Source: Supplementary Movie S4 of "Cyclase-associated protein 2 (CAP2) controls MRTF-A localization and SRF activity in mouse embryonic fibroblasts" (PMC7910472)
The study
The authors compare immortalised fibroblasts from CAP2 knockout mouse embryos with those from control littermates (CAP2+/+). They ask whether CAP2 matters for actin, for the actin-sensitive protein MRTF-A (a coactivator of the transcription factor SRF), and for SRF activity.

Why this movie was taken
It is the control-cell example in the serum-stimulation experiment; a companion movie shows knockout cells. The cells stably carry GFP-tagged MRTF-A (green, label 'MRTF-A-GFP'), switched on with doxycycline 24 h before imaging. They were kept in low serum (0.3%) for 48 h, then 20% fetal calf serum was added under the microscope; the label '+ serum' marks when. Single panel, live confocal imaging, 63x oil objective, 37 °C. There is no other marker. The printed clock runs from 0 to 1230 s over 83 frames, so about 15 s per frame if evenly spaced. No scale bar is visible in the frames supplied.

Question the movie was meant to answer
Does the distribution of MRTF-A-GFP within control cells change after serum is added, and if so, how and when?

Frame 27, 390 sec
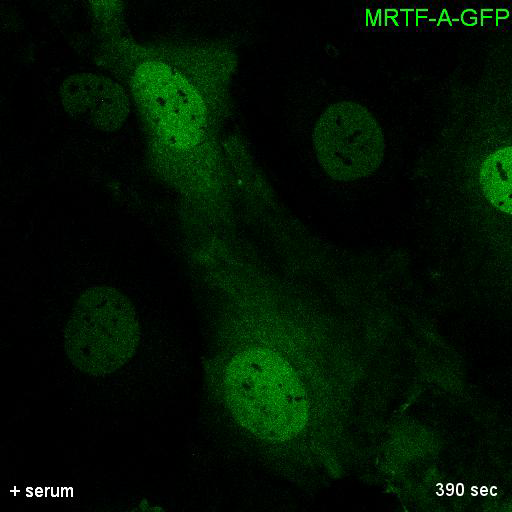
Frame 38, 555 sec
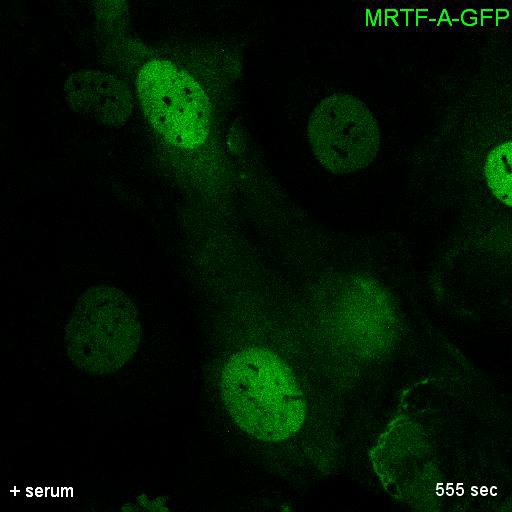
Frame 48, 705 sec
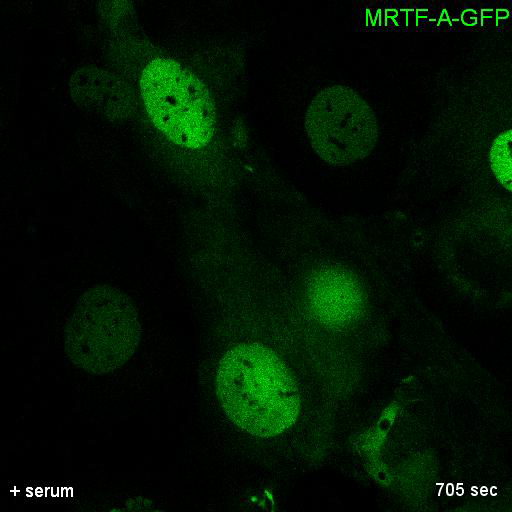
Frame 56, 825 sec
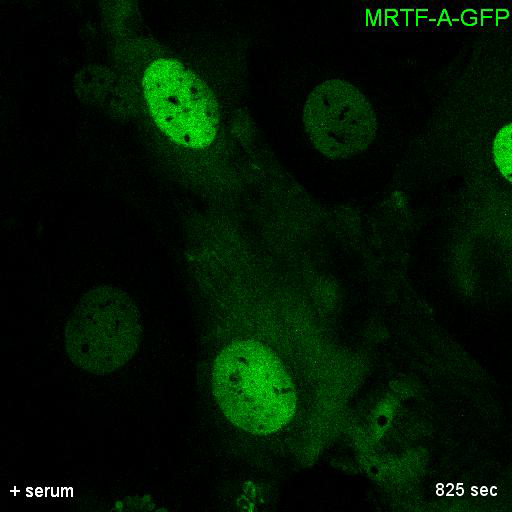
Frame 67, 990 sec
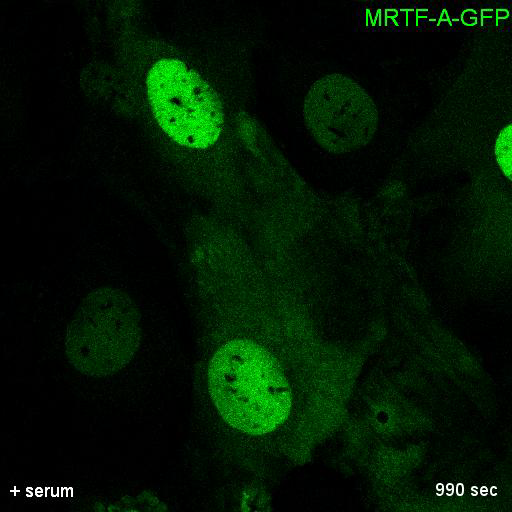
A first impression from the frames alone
A mound of MRTF-A-containing cytoplasm rises, contracts to a bright dome and disappears within about 6.5 min. The frames show a diffuse mound from about 435-450 s. It widens until about 630 s with small bright spots at its rim, then tightens into a smaller, brighter dome by 690-705 s. It shrinks around a tiny signal-free spot (735-765 s) and is nearly gone by 825-840 s. It is established that growth factors induce circular dorsal ruffles that constrict and close over minutes, sometimes into macropinosomes. A typical ruffle is a ring around a thin centre, but this structure looks filled, so a contractile bulge or a bleb-like dome is also possible. Signal density rises while area falls, which suggests cytoplasm being gathered. The notes mention the mound but not how far a filled dome departs from the classic form.

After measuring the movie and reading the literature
A serum-triggered mound contracts and vanishes
In one control fibroblast, about six minutes after serum, a filled mound containing the tagged protein MRTF-A moved inward, tightened until it was brighter than the nucleus, and disappeared; it is probably an ordinary closing dorsal ruffle, but that was not tested.

Serum makes fibroblasts ruffle, and in this control movie it also sends MRTF-A-GFP into the nuclei, which is what the authors set out to show. The first reader noticed that one strongly expressing cell meanwhile raised a mound beside its nucleus. The tests that would settle what this is (z-stacks, actin or membrane markers, dextran, inhibitors) cannot be run on this movie, so the cause is inferred.

The mound itself is real: one event in one cell. It appears at 435-450 s, reaches about 99 µm² at 615 s, shrinks to about 16 µm² by 810 s and then disappears. Its core brightens from 76 to 142, above the cell's nucleus at about 110, without clipping. Between 585 and 705 s its total signal varies by about 6% while its area falls by 44%, so signal is gathered before it is lost. Reference nuclei stay steady and no frame jumps, although slow drift of cytoplasmic brightness elsewhere remains unexplained. It has no nucleoli or sharp border, so it is unlikely to be a passing nucleus.

It also travels, which the reader missed: about 7.4 µm inward, outer edge advancing while the inner edge stalls. Starting at a patch, growing, reversing and closing at a shifted point is the published course of circular dorsal ruffles, which starved and restimulated mouse embryonic fibroblasts make. Other ruffles form in the same field, one around round dark vesicles.

Three measurements go against this. The centre was brighter than the rim in 19 of 19 frames, so no hollow phase was seen. Closure was slow, 0.017-0.036 µm/s against 0.13-0.18 µm/s published. The dark spot at closure is weak. Typical ruffle walls are about 5 µm wide, close to this structure's radius of 5.6 µm, so a missing hole is not decisive. I put a small dorsal ruffle at about 62% and a contractile bulge at about 25%.

Its brightness is the less ordinary point. The dome exceeds the nucleus and is over twice the 95th percentile of that cell's later cytoplasm. Tall, organelle-poor cytoplasm could do this; local retention of MRTF-A could too, at about 17-20%. A neighbour's dim arc speaks against general enrichment.

The one comparable movie, knockout, shows no mound, which supports no genotype claim. The paper does not mention it; Fig. 3A ends before it starts and Fig. S4 shows nothing like it. It is a well-measured single case of a probably known behaviour.

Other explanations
1. Contractile cytoplasmic bulge or bleb-like dome: about 25%. For: filled in 19 of 19 frames, near-constant signal while area falls 44%, smooth outline at f47-50, slow speed. Against: migrates 7.4 µm, rim flecks, takes minutes, ruffles nearby. Myosin untested.
2. Other dorsal ruffling without circular geometry: about 8%. For: no ring resolved. Against: round, single-point closure.
3. Another cell or nucleus drifting through the plane: about 3%. Against: no nucleoli-like voids or sharp border, shrinks in place. Not excluded by z-stack.
4. Focus, gain or display artefact: about 2%. Against: steady reference nuclei, no frame jumps. For a modulation only: cytoplasm of other regions drifts.
Separate question, its brightness: (a) tall, organelle-poor cytoplasm filling the optical section, about 80%; (b) real MRTF-A-GFP concentration or retention, about 20%. For (b): dome 142 against nucleus 110 and later cytoplasm 95th percentile 54-62; another ruffle reaches 107-131 at f42-54. Against: no volume marker; the neighbour's arc is dim (about 32-42, near that cell's cytoplasm of 24-30).

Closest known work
Nearest: PMC4289068 (opened): circular dorsal ruffles on fibroblasts grow from points, reverse, close to points, often translocate; width about 5 µm; 0.13 µm/s at small area. Same life course; here filled, slower, seen with MRTF-A-GFP. What is left as new: one example in which MRTF-A-GFP fills such a structure and outshines the nucleus.
- PMC5481797 (opened): expanding and collapsing actin fronts, macropinosomes at closure; interior depleted of actin, unlike this filled signal (different label).
- PMC3080874 (opened): PDGF-induced ruffles in starved mouse embryonic fibroblasts, largely myosin-II independent; no MRTF-A.
- PMC8355319 (opened): starvation then growth factor gives large dorsal ruffles in macrophages.
- PMC8042924 (opened): Rac1-driven dorsal ruffles; no filled MRTF-A dome in the passages read.
- PMC4963197 (opened): MRTF-A localisation; no match for ruffle, lamelli, membrane or live cell.
- PMC4689489, PMC5902610: not opened (abstracts).
Searches for MRTF-A in ruffles found no report; they cover titles and abstracts of open papers only.

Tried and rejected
- First mound tracker latched onto the nucleus and crashed; replaced. A check rows f28-30 and f56-62 are other cytoplasm.
- 'cytmax98' and cytoplasm columns of a check are contaminated by the nuclear edge; a check used instead (95th percentile only, as its maximum picks up a ruffling edge; nuclear area before f32 includes cytoplasm).
- First lower-right ruffle brightness included the clock; redone.
- Rim-versus-core test found no hollow phase, so the ruffle probability was lowered from 75% to 62%. Its printed header misstates the bands: the code used rim 5-10 px from the edge and the deepest 20% as core.
- Circle fit to the neighbour's ring was unstable; not used as strong evidence.
- Knockout detector hit near (313,303) is not a mound. No genotype difference is claimed.
- Dip and recovery of nearby cytoplasm as exchange with the mound: not separable from focus drift; not claimed.

